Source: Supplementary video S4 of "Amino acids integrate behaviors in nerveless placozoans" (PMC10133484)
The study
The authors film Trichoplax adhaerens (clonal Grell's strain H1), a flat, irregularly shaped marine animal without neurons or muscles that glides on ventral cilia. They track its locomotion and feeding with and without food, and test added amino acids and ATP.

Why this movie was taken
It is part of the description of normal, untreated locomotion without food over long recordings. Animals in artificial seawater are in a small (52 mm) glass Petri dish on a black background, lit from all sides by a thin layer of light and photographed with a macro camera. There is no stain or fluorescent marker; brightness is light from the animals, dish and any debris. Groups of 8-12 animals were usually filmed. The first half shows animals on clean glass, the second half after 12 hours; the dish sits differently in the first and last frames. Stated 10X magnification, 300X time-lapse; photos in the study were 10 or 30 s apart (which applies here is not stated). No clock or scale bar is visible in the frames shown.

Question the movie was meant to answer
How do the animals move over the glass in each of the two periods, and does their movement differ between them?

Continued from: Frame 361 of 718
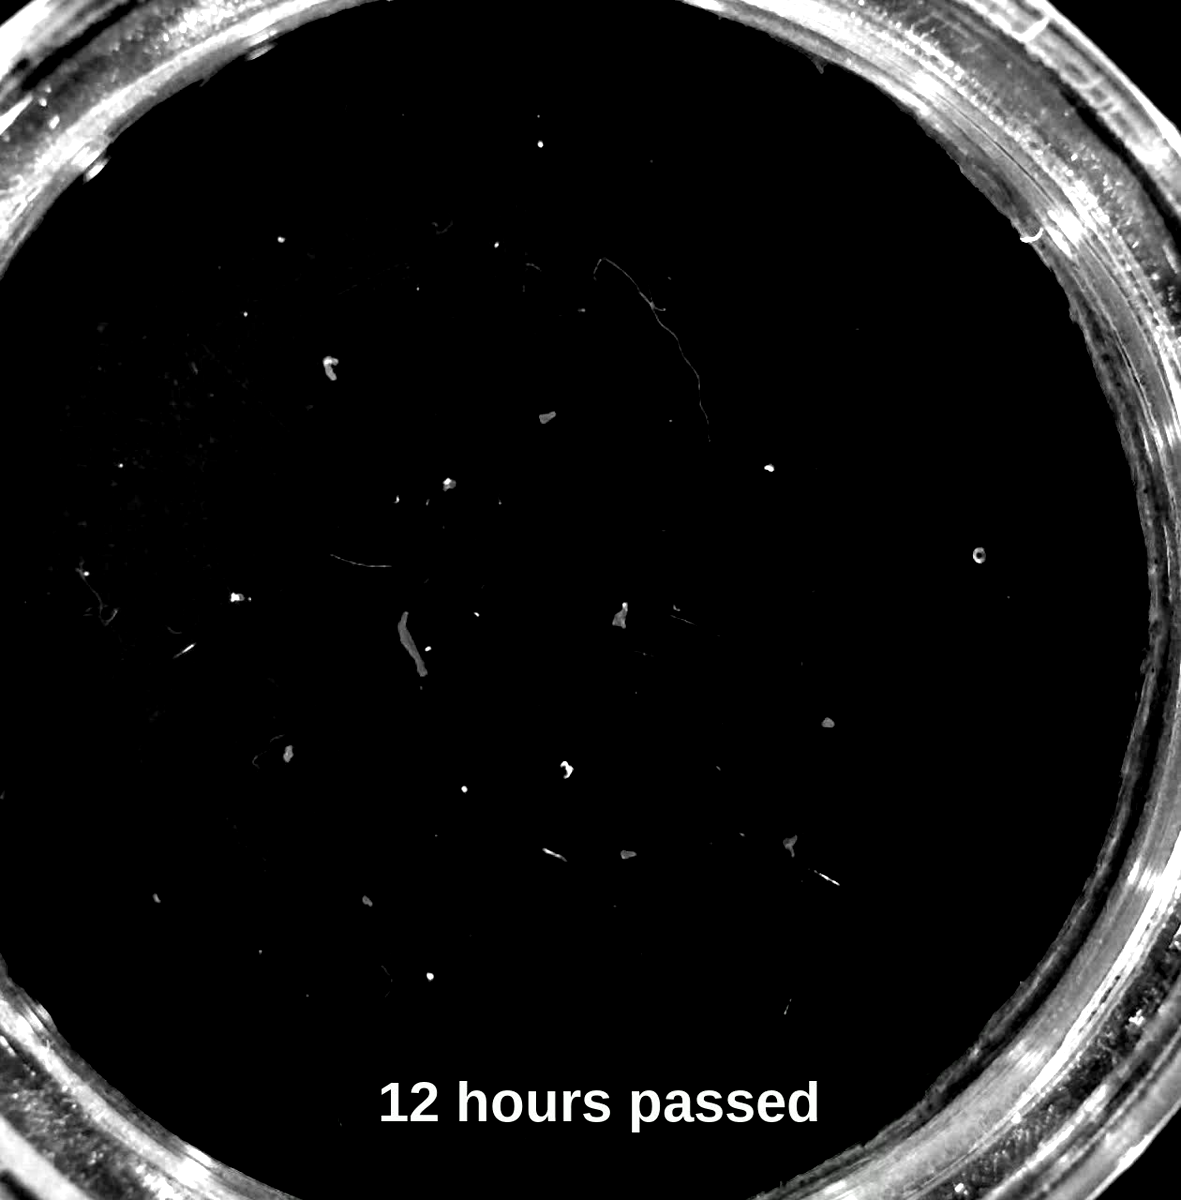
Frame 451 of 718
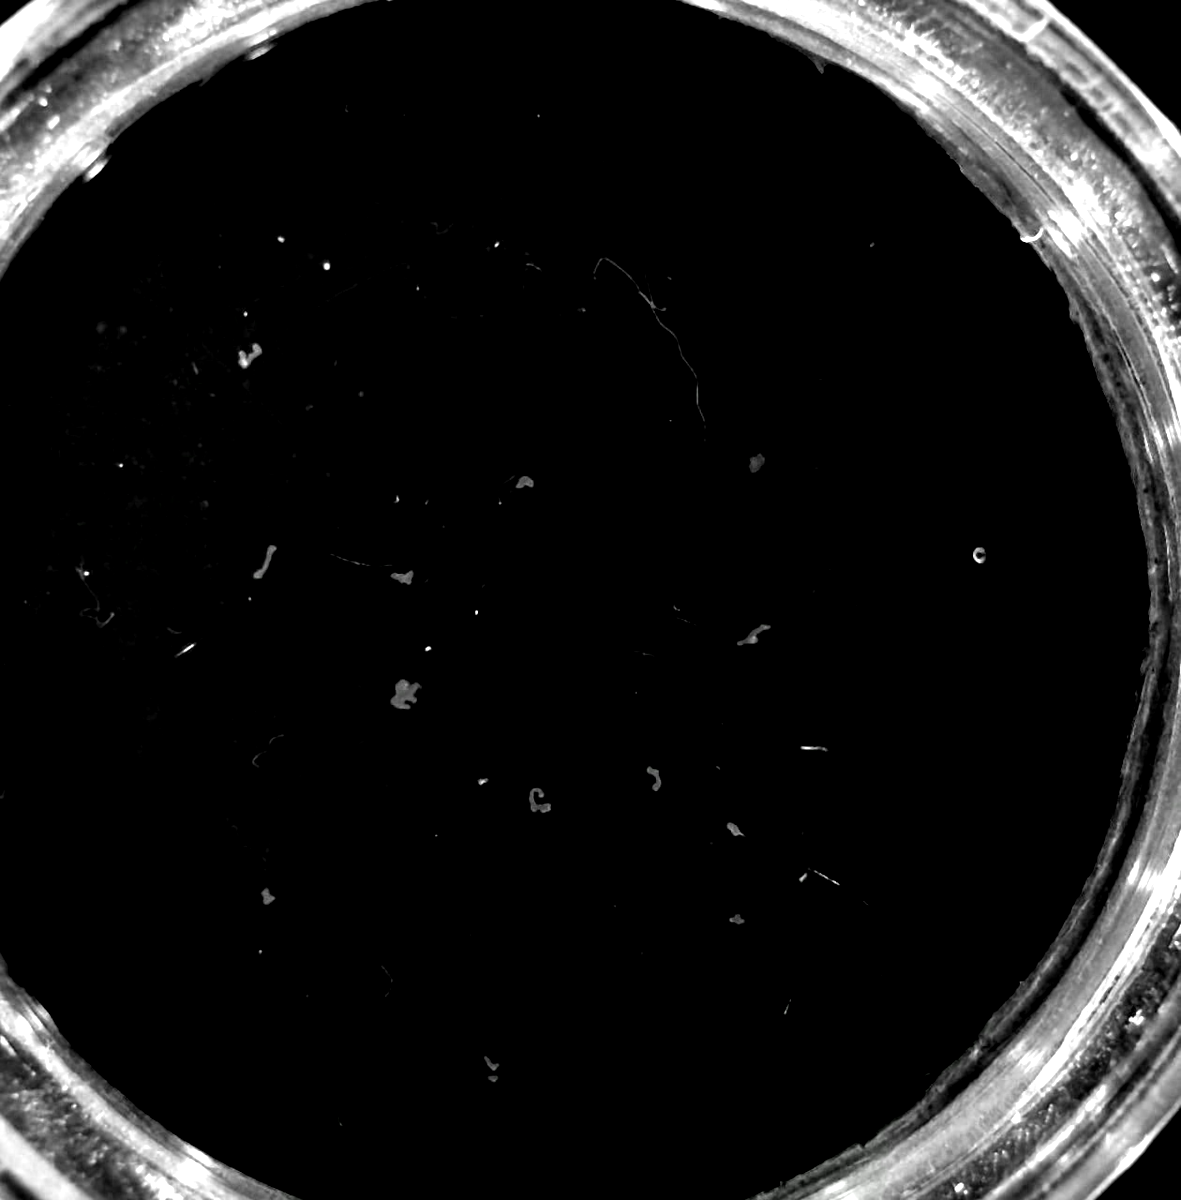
After the gap the animals still glide and reshape, so neither hours without food nor any deposited mucus has stopped their cilia from working. Most are already travelling: ten of fifteen end more than two body lengths from where they began. Several that began compact and bright open into dimmer bodies. The clearest, near the middle, lifts out of a tight fold, trails a bright tail, spreads as a sinuous band and curls into a hook. Part of the earlier small, compact look was therefore reversible folding, perhaps after the dish was moved.

The largest plate passes from band to H-shape to lobed sheet with little net gain, again suggesting opposed ciliated regions. A loose fibre sweeps clockwise through the lower dish faster than most animals. It touches one small animal end to end and then leaves it behind, so water movement is the likelier carrier, although contact may deflect it; another fibre stays fixed.

About fifteen bodies move, more than the baseline ten, but no fission is seen. Two small ones near the bottom meet and move on together, separateness unresolved. The ring never travels, so it is probably debris rather than a curled animal.

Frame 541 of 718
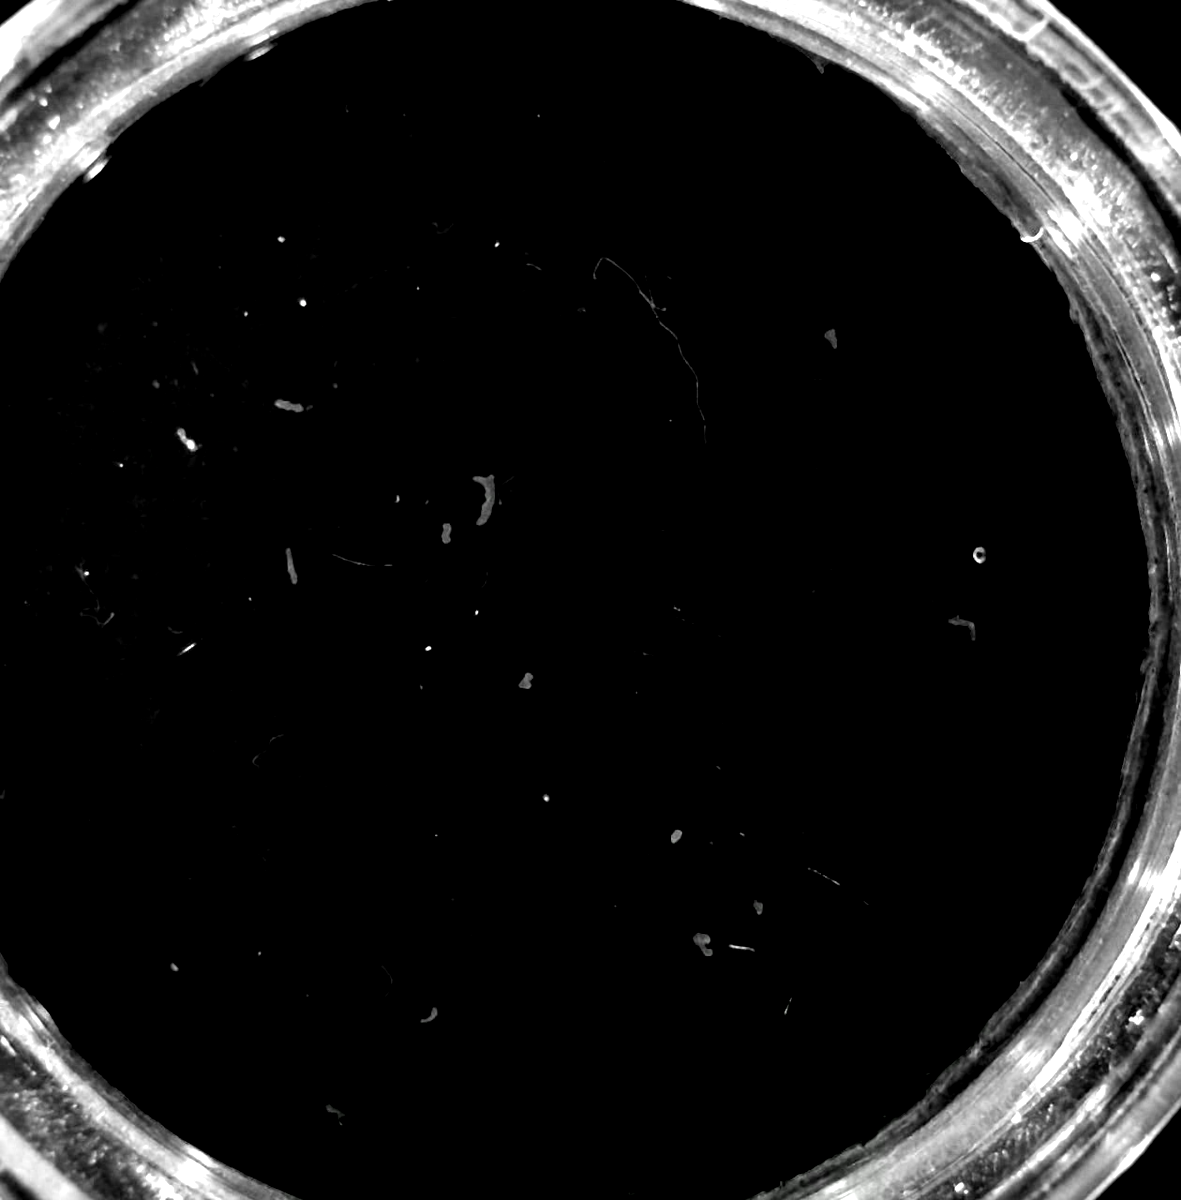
The fasted animals now nearly all travel, so sustained, directed ciliary propulsion persists in the later period: thirteen of the fourteen that can be followed shift by more than two body lengths. The largest plate, which had gained little ground, tightens into a band, crosses a fixed speck, spreads into a sheet, then elongates and curls as it glides on. The speck stays behind and the plate soon leaves it, giving no sign of feeding. Probably its opposed ciliated regions have come to agree on a direction.

Another animal glides steadily toward the side wall, while two near the middle pass on opposite headings, so each follows its own propulsion rather than being carried by the water. The brightest animal at the left repeatedly folds yet still moves, so folding hampers travel only partly. The large plate and a small neighbour come close, then separate.

The small pair near the bottom also parts, favouring two separate bodies over fusion, and one of them glides outward until it leaves view. The loose fibre continues clockwise, then slows to about an animal's pace as it lies alongside a small animal and passes to its other side. The two touch, but whether the animal drags the fibre or merely obstructs it is unresolved. No fission is visible.

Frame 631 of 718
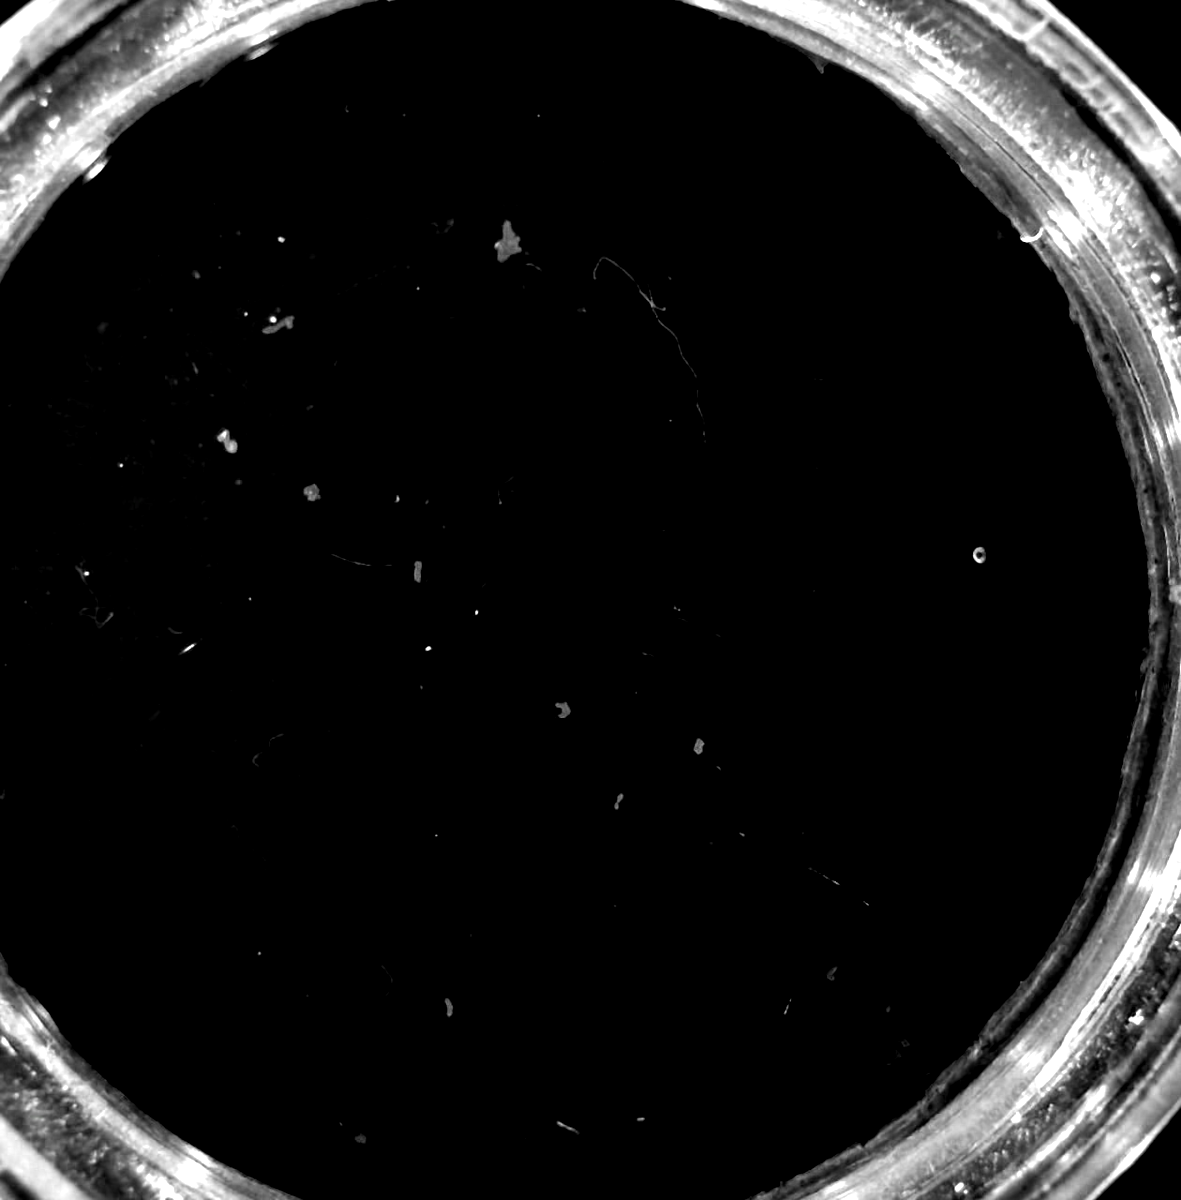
The fasted animals still alternate between travel and contraction. The largest plate holds one general heading toward the upper rim for several body lengths, passing from forked to band-like to lobed and ending spread over a fixed speck. Its cilia can therefore keep a net direction while the tissue deforms; whether it is feeding cannot be told.

Its small former neighbour does the opposite: it shifts briefly, tightens into a bright, nearly stationary ball, then reopens as a dim rod. Balling probably removes many cilia from the glass. A bright dot lower in the dish creeps and later elongates too, so it was probably a small compact animal.

Two animals on the right glide wallward, dimming until lost or barely visible, and two others at the lower right also dim as they head outward. They may be climbing the wall or leaving the best-lit glass; this is not death or dissolution.

The loose fibre first lies almost still and briefly touches the larger of the lower-right animals. They separate, the animal going outward and the fibre the other way, and the fibre then accelerates to several times any animal's pace with nothing touching it. Free drift therefore carries it, with contact at most slowing it. No fission is visible.

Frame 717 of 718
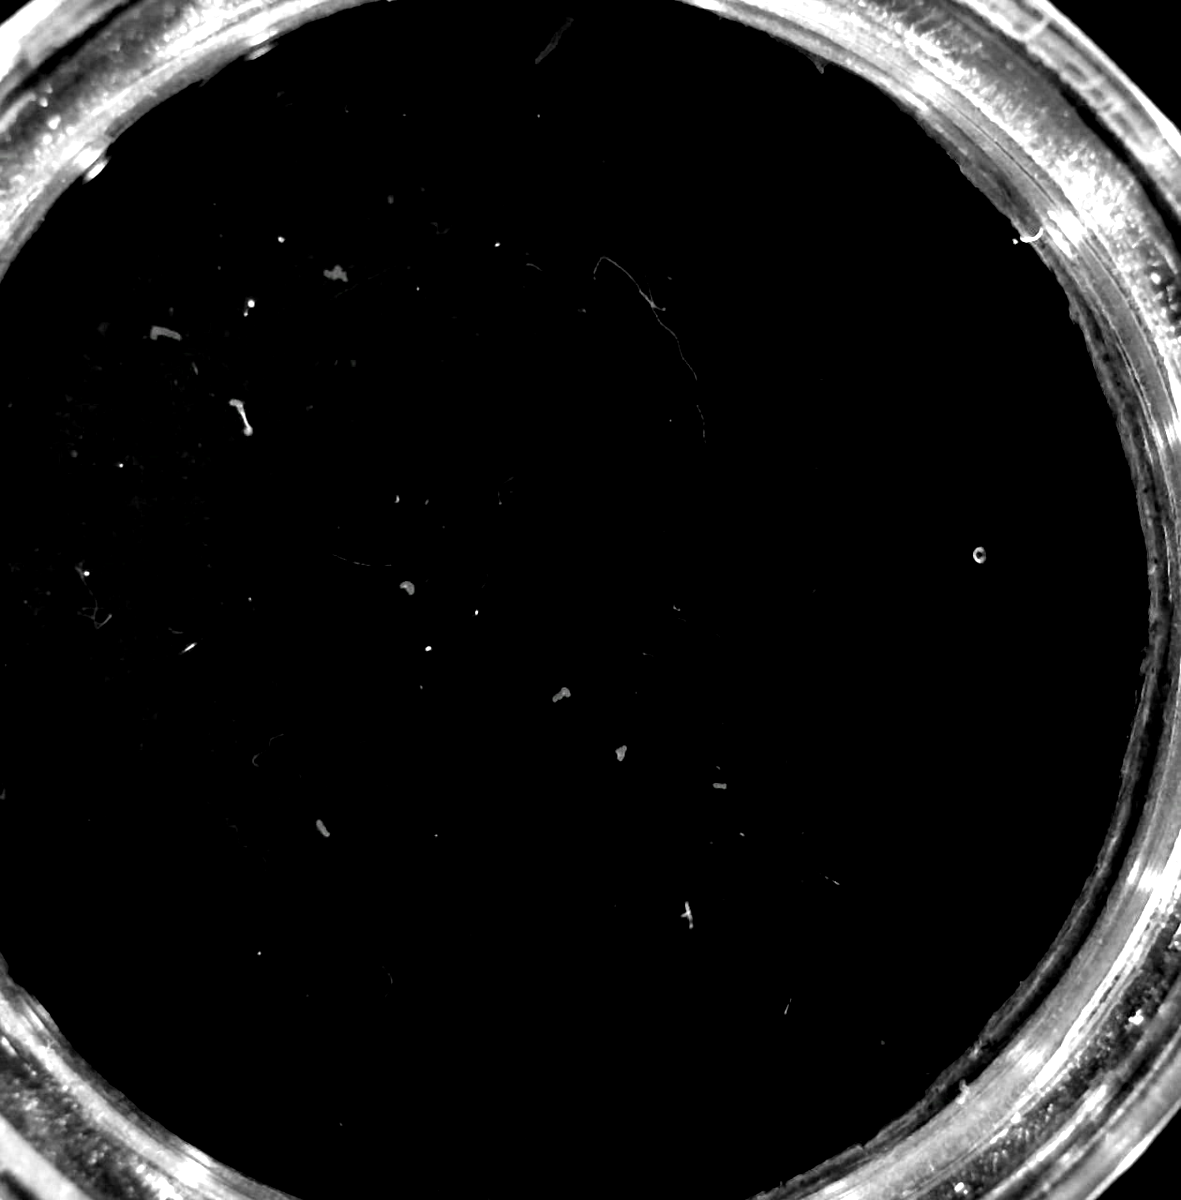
The fasted animals end the record gliding actively and steering separately. One plate near the middle heads steadily toward the upper rim while changing outline, and another crosses from the lower glass. A third loops back almost to its start, so direction still appears to be renegotiated among ventral cilia. The largest plate leaves its speck behind, with no sign of feeding, then stretches into a dim band near the wall. A compact bright body now rests against the wall where one of the fading animals was heading, probably that animal folded up there.

The brightest animal curls, balls up, then opens into two lobes joined by a thin bridge. Opposed lobes probably pull it taut. This could precede fission, but the bridge holds, and similar stretching reversed earlier.

The loose fibre completes a wide clockwise circuit at up to ten times the animals' pace, past one that does not follow, so circulating water carries the fibre while animals hold their own courses on the glass.

Both periods therefore show the same repertoire of travel, reversal and reshaping. Average gliding speed and path straightness are similar in the two; the later bodies are smaller and more numerous, and these views cannot separate mucus from hunger.

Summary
Trichoplax is a thin plate of epithelial cells whose ventral cilia step against the glass. Without neurons or a fixed front, it probably travels when most cilia push the same way and stretches or curls when regions disagree.

On clean glass (frames 1-359), ten separate animals reshaped continually. Up to frame 181, two broad plates travelled far while several brighter, folded animals stayed near their starting places. From about frame 181 to 271, some of these, including the long band, began to travel too. Two animals never moved more than about two body lengths from their start. Others reversed, followed the wall and left it.

At frame 361 the record jumps 12 hours. About fifteen bodies, mostly smaller, are present and individuals cannot be matched. All of them travelled: the largest plate gained little ground until frame 451, then crossed several body lengths by 631. Others balled up and reopened, several glided out to the dim margin or out of view, and one ended as two lobes joined by a bridge (717). Water circulates in both periods, carrying specks and, later, a loose fibre faster than the animals, which keep their own courses. No completed fission or feeding is visible, and real time per frame is not stated.

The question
In both periods the animals glide independently on changing courses, alternating travel with stretching, folding and reversal (frames 1, 91, 181 and 271 on clean glass; 451, 541, 631 and 717 later). Tracking shows no clear switch to a new behaviour. If the visible rim is 52 mm across, median speed is about 0.06 mm per frame before and 0.07 after, a difference within the spread between animals (p about 0.2), and path straightness is the same. Three differences remain. The later bodies have about half the outline area, so they cover their own length about twice as fast. None stays put, whereas three of ten hardly left their starting places earlier. Early travel on clean glass is also low and rises by frame 181, which may reflect recovery from transfer. Repositioning, unmatched individuals, hunger and possible mucus prevent assigning a cause.

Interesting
First, at frame 1 five of ten animals sit on a bright speck that stays put when they leave; random placement would give about one. In other work newly placed Trichoplax leave a tangled clot of mucus where they first attach (PMC6737977), so the specks may be attachment clots; debris carried over at transfer is the alternative. Mucus and nuclear stains, with cleaned transfers as a control, would tell.

Second, dim, spread animals tend to travel farther than bright, folded ones, but the link is uneven: on clean glass it holds between animals and not within one animal over time, and after 12 hours the reverse. Light also falls off toward the rim, where travellers end up. Ciliary contact may gate travel, but my confidence is low; imaging contact from below while tracking speed would test it.

Third, about fifteen mostly smaller bodies move after the gap, against ten before, yet their summed area is lower. Fission or fragmentation in the unseen hours, with contraction or tissue loss, is possible; so are different animals. Larger Trichoplax are reported to move less coherently (PMC10089153), so size alone could alter travel, although straightness did not differ here. Filming marked animals continuously, measuring area and counting, would decide.

